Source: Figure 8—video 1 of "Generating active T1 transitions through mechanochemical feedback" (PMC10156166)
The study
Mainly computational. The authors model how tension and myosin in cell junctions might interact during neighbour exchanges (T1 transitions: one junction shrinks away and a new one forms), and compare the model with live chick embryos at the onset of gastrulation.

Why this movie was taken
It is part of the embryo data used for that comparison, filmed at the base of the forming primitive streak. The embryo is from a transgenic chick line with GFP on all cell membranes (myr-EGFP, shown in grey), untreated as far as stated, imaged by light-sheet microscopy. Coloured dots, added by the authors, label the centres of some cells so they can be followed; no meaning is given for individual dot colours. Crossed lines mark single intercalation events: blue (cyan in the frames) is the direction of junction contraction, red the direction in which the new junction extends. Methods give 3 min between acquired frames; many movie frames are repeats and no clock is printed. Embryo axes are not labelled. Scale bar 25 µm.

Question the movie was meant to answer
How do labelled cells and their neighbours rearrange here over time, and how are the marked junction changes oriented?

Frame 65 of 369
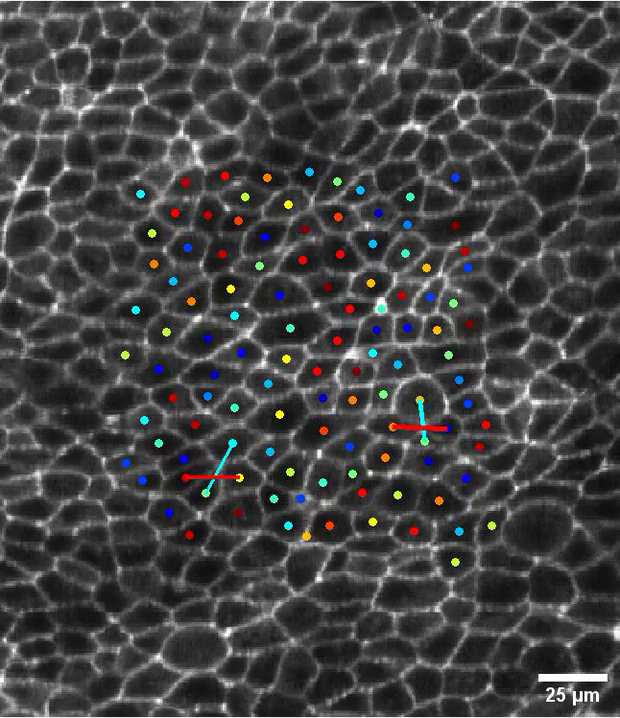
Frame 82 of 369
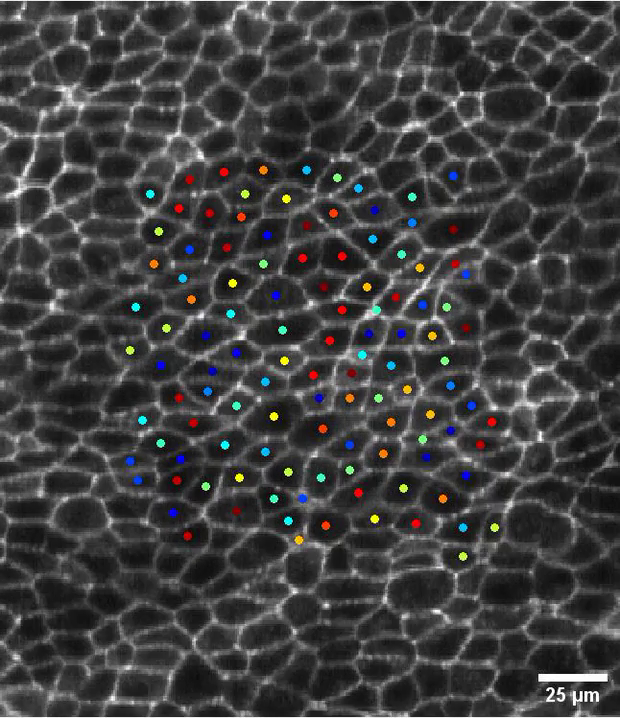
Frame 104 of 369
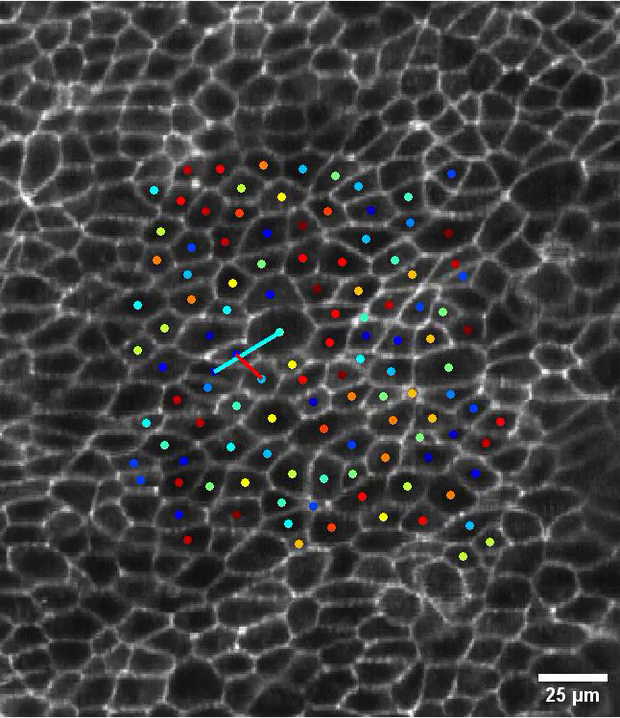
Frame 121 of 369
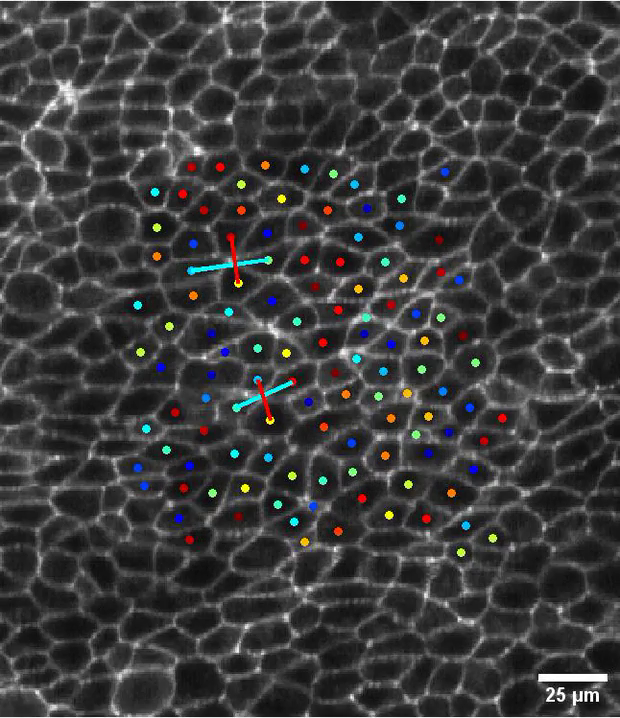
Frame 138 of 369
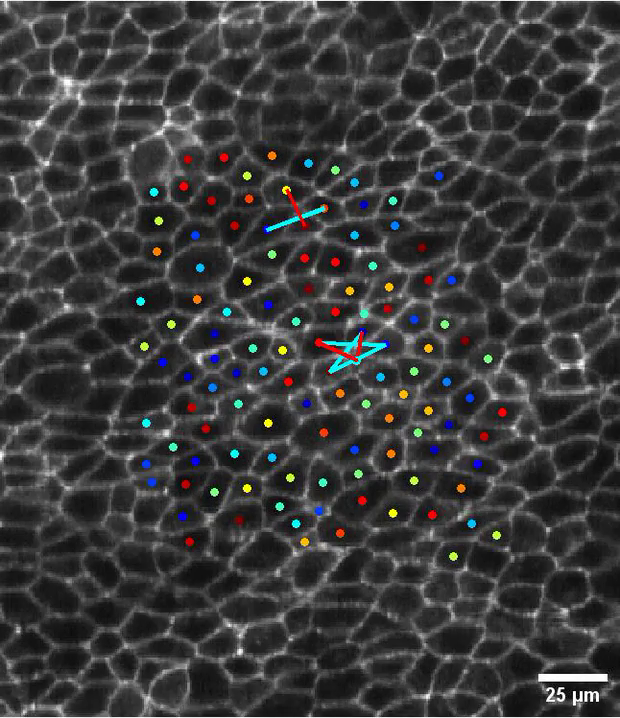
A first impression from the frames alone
Mitotic cells act as the contracting partner, and a daughter often completes the exchange. Seen: by the running tally, 23 of 37 labelled mothers had recently been in a contracting pair and none in an extending pair. Many divided close to the contraction axis. A daughter often landed several µm nearer the intended partner while the flanking pair parted by 3-8 µm. Known: division promotes rearrangement in chick epiblast. Inference: some exchanges counted as junction-contraction T1s may be rounding-and-cytokinesis T1s, with swelling pushing the flanking cells apart and anaphase placing a daughter at the new contact. A simpler geometric reading also fits, because a cell that enlarges tends to gain neighbours. That would explain the one-sided pairing without any active junction signal.

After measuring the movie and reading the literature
Cells near division join, not part, in swaps
In one chick embryo movie, cells within 30 minutes of dividing were marked 31 times in the pair of cells that comes together during a neighbour swap and never in the pair that parts, but a second movie did not clearly repeat this and the cause was not tested.

Two limits come first. The result was not significant in the only other embryo movie, and its cause cannot be tested here, because there is no myosin signal and mitosis was not blocked.

When an epithelial cell prepares to divide it swells and rounds at its apical face. The first reader proposed that some marked swaps are made by this process and completed by a daughter cell. In 86 distinct images I recovered 158 marked swaps and 40 dividing mothers. In the 30 minutes before division, mothers appear 31 times in the pair that comes together and never in the pair that parts; earlier they appear in both. Line colour at the mothers' dots gave 33 to 0.

The daughter part does not hold as a rule. In 27 of 30 events the new contact is detected before division, three of them marginally. In 3 it appears only at or after division, including the reader's own example near frame 104. A daughter lands nearer the partner, but also nearer other neighbours, and the match with the division axis largely reflects a shared tissue axis.

Swelling is the best explanation, at about 60%. Mothers enlarge about 1.6-fold, 27 of 31 marks fall within 9 minutes of the half-rise, and neighbour number rises late to 7.7. Large cells that are not dividing do not join more; fast-growing ones do, although growth was measured across the swap. Against it, 16 of 31 marks precede the half-rise. Matching for area and growth predicts 10.9 to 7.5 where 18 to 0 was seen, so growth alone is not enough.

In the anterior movie the counts were 10 to 3 in the last 21 minutes and 14 to 9 in the last 30, with poorer tracking. The strict rule therefore applies only to the main movie.

The paper pools all T1s and says division was not considered. Extra sides in mitotic cells are well known; PMC4048254 ascribes them to neighbours' divisions, and here about half the excess was present well before swelling. Division-driven intercalation in this tissue is known too, described as insertion between daughters; the original article could not be opened. What is left as new is the per-event pairing and its timing in one movie. The other 128 exchanges stay oriented, so the paper's comparison is not overturned.

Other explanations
1. Active junction shrinkage, with approaching division coincidental or favoured by it: about 25%. For: 16 of 31 marks precede half-rise; mitotic events follow the tissue contraction axis. Against: 0 red in 30 min over 40 mothers. Untested: no myosin channel.

2. Daughter placement completes the exchange: about 5% as the general rule. For: 3 of 30 contacts first appear at or after division, and 3 more are marginal. Against: the other 24.

3. Static size: about 3%. Non-dividing cells of 1500-2400 px gave 24 cyan and 41 red; area-only matching predicts 8.1 vs 9.4, observed 18 vs 0.

4. Annotation or tracking artefact: about 7%. For: marks were hand-corrected, crosses were missed, and mothers were picked unblinded. Against: segmentation shows contacts gained and lost at the marks; no red line at any mother's dot.

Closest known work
Nearest opened: PMC4048254 (Gibson 2014, passages). Same: mitotic cells average seven sides versus six. Differs: fly wing disc and models; attributes the gain mainly to neighbours' divisions and neglects rearrangement. My data partly agree: mothers already had about 6.7 neighbours 42-48 min before division against a tissue mean of 5.7, so about half the excess predates swelling.

PMC7511600 (review, passages): same tissue; summarises Firmino 2016 as division-mediated intercalation in which other cells slip between separated daughters after cytokinesis. Differs: here most swaps precede cytokinesis and the mother is in the joining pair. Firmino 2016 itself (PMC6485541) could not be opened and may contain this.

PMC12324399 (passages): mitosis-linked swaps basally, mostly on daughter reinsertion; calls apical rounding and contact changes well characterised.

PMC7033729 (passages): chick junction tension; says divisions support the flows. PMC5460904 (abstract only): mitotic rounding needs apical expansion.

Left as new: the per-event 31-to-0 pairing and its timing, in one embryo movie.

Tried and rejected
- Daughter placement as the general rule: 3 of 30 clear, 3 marginal.
- Static area as the cause. Joining cells larger in general: no (non-mitotic median 1017 vs 1022 px, p=0.16).
- Daughters as parting partners within 10 images of division: 13 red, 9 cyan, not convincing.
- Late side gain as the whole source of the mitotic excess: withdrawn, since about half is there 42-48 min before division.
- Mitosis making the oriented exchanges: no; the other 128 stay oriented (0.44).
- First segmentation split mothers before division and was redone; first cross detector replaced.
- Not run: myosin, blocked mitosis, rotated spindles, blinded scoring of mothers.

